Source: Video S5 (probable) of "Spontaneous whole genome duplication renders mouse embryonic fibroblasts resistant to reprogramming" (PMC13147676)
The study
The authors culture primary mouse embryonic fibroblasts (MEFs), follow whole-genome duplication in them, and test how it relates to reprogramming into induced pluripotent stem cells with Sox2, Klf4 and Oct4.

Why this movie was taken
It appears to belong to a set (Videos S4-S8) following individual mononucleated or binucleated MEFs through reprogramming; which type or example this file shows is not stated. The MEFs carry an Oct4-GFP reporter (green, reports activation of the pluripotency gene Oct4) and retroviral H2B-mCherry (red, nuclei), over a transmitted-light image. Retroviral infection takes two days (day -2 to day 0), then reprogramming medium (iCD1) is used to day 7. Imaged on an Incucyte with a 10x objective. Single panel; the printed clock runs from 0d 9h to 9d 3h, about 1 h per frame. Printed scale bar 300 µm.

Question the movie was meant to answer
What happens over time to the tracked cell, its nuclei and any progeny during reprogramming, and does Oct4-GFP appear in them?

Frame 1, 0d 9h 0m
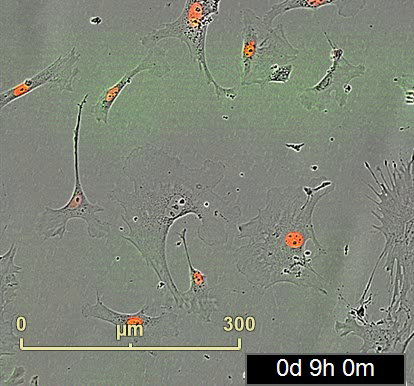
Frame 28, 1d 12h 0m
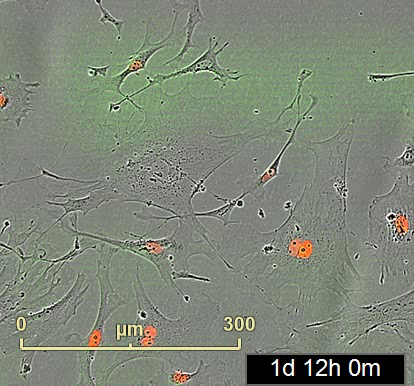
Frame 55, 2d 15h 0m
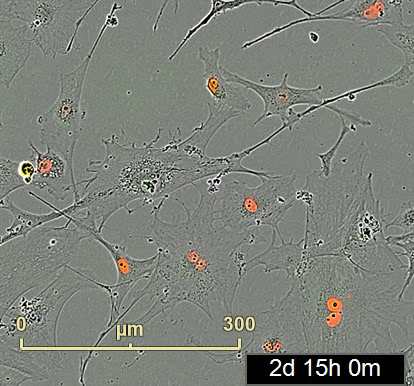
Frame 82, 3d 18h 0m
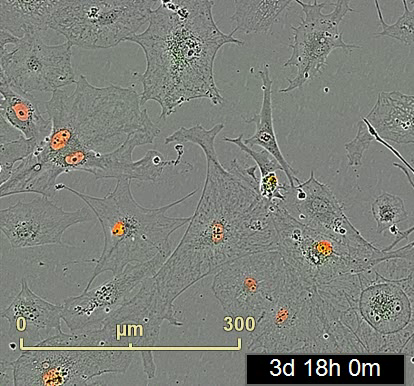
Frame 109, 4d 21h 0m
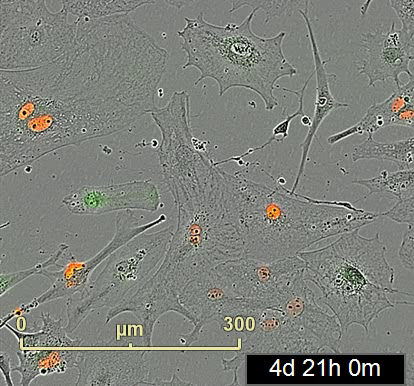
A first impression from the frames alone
Apparent spontaneous fibroblast fusion makes a binucleated cell that later divides. Seen: a labelled and an unlabelled cell meet at about 23 h. Their nuclei pair by 1d 1h, and the dark nucleus gains H2B-mCherry from 1d 2h, nearly matching its partner over the next day or so. The nuclei travel and turn together until the cell divides at 3d 9h to 3d 10h. Inference: a shared cytoplasm supplying tagged histone explains this better than overlap or failed cytokinesis, which would give equally labelled sisters. It would be a second route to whole-genome duplication in the same culture, with genomes from two cells. It happens during retroviral exposure, so fusion aided by viral envelope is a possible but untested cause.

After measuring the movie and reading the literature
Two fibroblasts seem to fuse, then divide
In 2 of 6 movies of virus-based reprogramming, a labelled mouse fibroblast appears to merge with an unlabelled neighbour and share its tagged nuclear protein with the second nucleus; one merged cell later divided as a single cell and the other switched on the pluripotency reporter without dividing.

Limits first. No membrane marker, cytoplasmic marker or genotype exists in these movies, so membrane merger is inferred. A sister-pair control failed to track, and the speed of red onset from a cell's own provirus was not measured. The claim rests on 2 events in 6 movies, all author-selected.

The first reader saw a bright fibroblast and an unlabelled one meet, and proposed fusion. In the main movie each has its own nucleus before contact. They meet at 0d 23h. The dark nucleus is followed hour by hour to the bright one's side, and no unlabelled nucleus leaves. Red becomes visible in it at 1d 1h to 1d 2h. It has about 0.45 of its partner's level three to four hours after pairing and mostly 0.80-0.90 a day later. The ratio is noisy, stops short of 1, and the donor does not dim.

The pair moves and turns together for 56 h. At 3d 10h the cell is rounded with two compact chromatin masses; an hour later there are two daughters, one nucleus each, with nearly equal red (25.0k and 25.6k). Two overlapping cells that both divided would give four nuclei. A neighbouring pair parts without visible rounding, so it is the rounding, compaction and fragments that argue for mitosis.

In additional file 13 a bright nucleus pairs with a pale one at 0.28 of its level. Over about 33 h the pale one gains and the bright one loses red until they match, though the ratio dips to 0.73 again before returning to near 1. They lie in one disc-shaped outline. Granules hide the start. Four other movies gave no convincing case in a coarse search.

That second cell turns on Oct4-GFP: perinuclear green rises from 6-10 to 65 against a background of 3-9, then fades to 19; it does not divide. The movie matches the control-shRNA panels of Fig. 4F by clock (inference). The paper says binucleated cells lose reprogramming capacity, scored by colonies; one non-dividing green cell does not contradict that.

The paper lists three routes to doubling and, in what was read, not fusion. Spontaneous fusion is known in H2B-labelled breast epithelium, and PEG-fused mouse fibroblasts can divide as tetraploids. The kind of event is known; this setting is new as far as the searches reach. Frequency and cause are untested, including any role for virus. Two-colour cultures with and without virus, and a membrane marker, would settle it.

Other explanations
1) Overlap of two unfused cells, the second starting its own provirus (about 9% in the main case). For: infection is under way, other cells gain red, and the main-case donor does not dim. Against: onset coincides with pairing, the pair lasts 56 h, and the division gives two nuclei where two dividing cells would give four; in file 13 the levels converge with a fall in the donor. 2) Failed cytokinesis (about 2% main; higher in file 13, where the start is hidden). Against: no rounding or mitosis is seen before pairing in the main case and the labels start unequal. 3) Bright cell already binucleated with a hidden dim nucleus (about 2% main, more in file 13). Against: the dark nucleus is followed hour by hour in the main case. 4) No mitosis at frame 74, only overlapped nuclei parting; a neighbouring pair does part without visible rounding. Against: rounding, compact chromatin without visible nucleoli, fragments, changed nucleolar pattern, equal daughters. 5) Engulfment of one cell by the other. Against: both nuclei look intact throughout.

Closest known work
Nearest opened: PMC13663049 (passages read): spontaneous fusion of H2B-GFP and H2B-mCherry breast epithelial cells, hybrids recovered by double selection, movies of their divisions. Same kind of event; differs in an epithelial line, selection after the fact and no reprogramming. PMC3248137 (passages read): mouse 3T3 fibroblasts fused with PEG, with some bipolar mitoses and stable tetraploids; same fate, but induced. PMC13147676 (source, opened): same cultures and division of binucleated cells, no fusion route. Search abstracts only, not opened: PMC2248597 (syncytium induction by ecotropic mouse gammaretroviruses), PMC4717186 (virions can fuse adjacent cells), PMC10931070 (stromal-prostate cancer cell fusion). Six searches gave no paper on fibroblast-fibroblast fusion during retroviral reprogramming; they reach open titles and abstracts only. Left as new: direct time-lapse of apparent fusion in primary fibroblasts in this setting, followed to division in one cell and to reporter activation in another.

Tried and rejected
A kinetic control on an evenly labelled sister pair failed: tracking of the Case 1 cell was lost, so the even labelling of cytokinesis-failure pairs is by eye only. Onset speed of red from a cell's own provirus was not measured, so rival 1 lacks that comparison. Frame 17-18 ratios were rejected. Detector flags zoomed in files 6, 9, 10 and a later one in 13 were debris, dying cells or single or passing cells; three short flags were not zoomed. No rate was estimated from six author-selected crops. Viral cause untestable here.

